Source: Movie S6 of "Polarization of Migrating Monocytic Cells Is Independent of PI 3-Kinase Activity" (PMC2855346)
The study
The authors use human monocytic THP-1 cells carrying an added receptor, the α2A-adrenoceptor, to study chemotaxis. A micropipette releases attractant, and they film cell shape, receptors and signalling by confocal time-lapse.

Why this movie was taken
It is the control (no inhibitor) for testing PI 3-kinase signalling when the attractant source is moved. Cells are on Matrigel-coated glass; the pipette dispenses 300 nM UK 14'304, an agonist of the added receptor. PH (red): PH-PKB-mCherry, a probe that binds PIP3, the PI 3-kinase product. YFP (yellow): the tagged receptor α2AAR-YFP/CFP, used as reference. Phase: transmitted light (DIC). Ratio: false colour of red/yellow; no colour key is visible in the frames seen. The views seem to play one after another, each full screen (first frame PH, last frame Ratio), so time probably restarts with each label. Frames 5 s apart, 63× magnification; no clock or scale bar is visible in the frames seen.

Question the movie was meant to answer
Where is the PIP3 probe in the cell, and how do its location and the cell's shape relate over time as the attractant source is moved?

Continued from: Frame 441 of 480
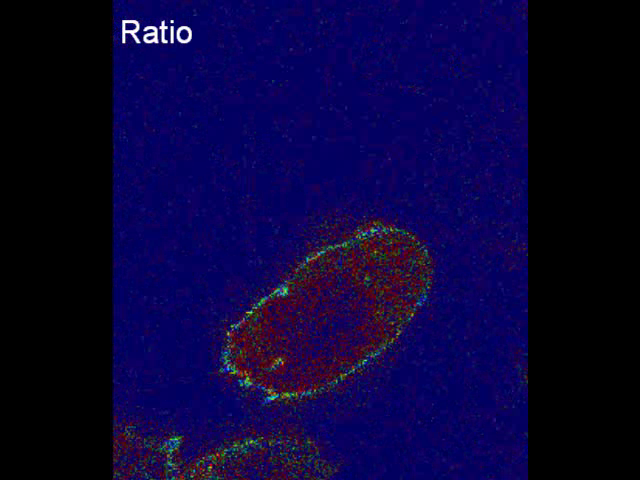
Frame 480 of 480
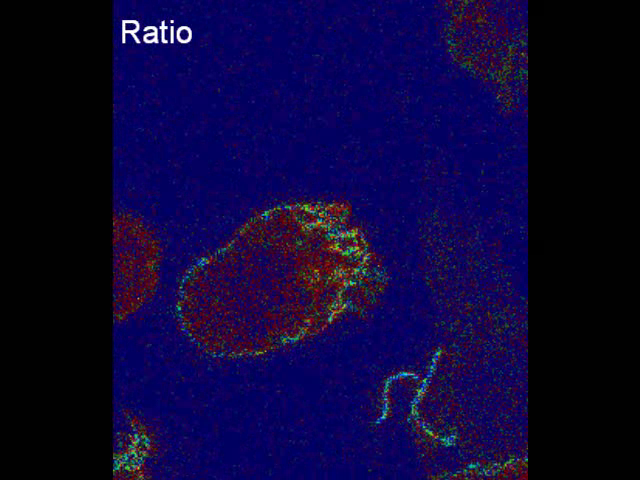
The lower cell reverses polarity by first raising a receptor-rich ruffle at its rear shoulder, then transferring its PIP3 to the new side. The shoulder swelling becomes a knob by about 04:05, then a folded patch by 04:25, while the body rounds and the old front keeps its folds. Between about 04:15 and 04:45 this patch and the old front hold similar probe per receptor, each about three times the cytosol or more, so two PIP3-rich fronts coexist. The displaced neighbour touches the old end only after the knob appears, so contact probably did not start the reversal.

From about 04:45 a thin veil widens on the side where the pipette was relocated, and cytoplasm enters it by 05:05. Over the same half-minute probe per receptor rises at the former rear pole and falls at the old front, crossing at about 04:55. By 05:20–05:40 the new front holds two to three times the new rear's share. Trapped cytosol could not exceed the cytosol's own brightness, so PI 3-kinase output is now concentrated at the new front. The swing accompanies the spreading lobe rather than clearly preceding it, which fits PIP3 reinforcing Rac-driven actin.

The newly visible neighbour's thin processes stay receptor-dominated as they lengthen, so they show no clear PIP3 hotspot.

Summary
THP-1 cells probably sense UK 14'304 through α2A-adrenoceptors spread over the whole plasma membrane and convert the gradient into local actin protrusion, front PIP3 and rear contraction; actin, myosin and Gi signalling were not labelled. The same experiment plays four times, so I use the transmitted-light clock. At 00:00 the cells are mostly rounded, and the lower cell has only a thin process facing the pipette. A lobe spreads beside it by 50 s, and by 01:40 the cell is pear-shaped, with PIP3 probe now concentrated in the front. The pipette moves closer around 01:40–01:45. Cytoplasm fills the front by 02:10, the rear follows by 02:35, and the cell turns toward the source, then smooths while keeping more PIP3 at its front. The pipette leaves by 03:45, displacing neighbours at 03:50. By 04:00 it is beyond the cell's former rear, and a ruffle is growing on the rear shoulder. Both ends are active and PIP3-rich around 04:30, the balance tips at about 04:55, and by 05:40 the cell points the opposite way with its old front now a smooth, PIP3-poor rear.

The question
The movie answers it for one cell. Its ruffled front faces the source before and after the move (frames 295, 360). PH-PKB-mCherry is mostly cytosolic at first (frame 1) and leads neither the first process nor the early lobe. From about 01:40 front membrane holds one and a half to two times the rear's probe at equal receptor brightness. After the move this asymmetry flips, ending two to three times higher at the new front (frame 480). Receptor-YFP is also dense in the folds (frame 201), so stacked membrane adds brightness, but it cannot explain the difference at equal receptor. Nor can trapped cytosol, because front folds are three or more times brighter than the cytosol. In a wortmannin-treated cell from the companion movie, membrane stayed dimmer than cytosol at both ends, although it still protruded. In mouse neutrophils too, a PH-PKB reporter polarises beyond membrane markers and depends on PI 3-kinase [PMC4739120]. Limits are the missing colour key, noise in thin rims, and the single cell followed through reversal.

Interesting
1. The new front starts on the rear shoulder, not at the pole nearest the relocated tip, and the cell does not U-turn. A contractile rear cortex may block protrusion at the pole; in neutrophil-like cells, myosin II makes strong rears unresponsive to receptor input [PMC8595366]. The site is clear, the cause a guess, and disturbance by the pipette is possible. Imaging myosin and F-actin while moving the source to several angles, with an agonist-free pipette as control, would test this.

2. The old front stays PIP3-rich after the source leaves and shares PIP3 with the shoulder ruffle for about half a minute before the new side wins. Local feedback at each front, competing for a limited resource, may explain this overlap. The coexistence is measured, the mechanism a guess. Imaging Rac activity with PIP3, and inhibiting PI 3-kinase just as both fronts are present, would test it.

3. A neighbour's thin process ends close to the pipette tip at 05:40, but its far part is absent from the ratio, probably because it lies outside the confocal plane. It could be a guided filopodium or a membrane tether pulled by the pipette; I cannot tell which. F-actin imaging in z-stacks and an agonist-free pipette would distinguish them.

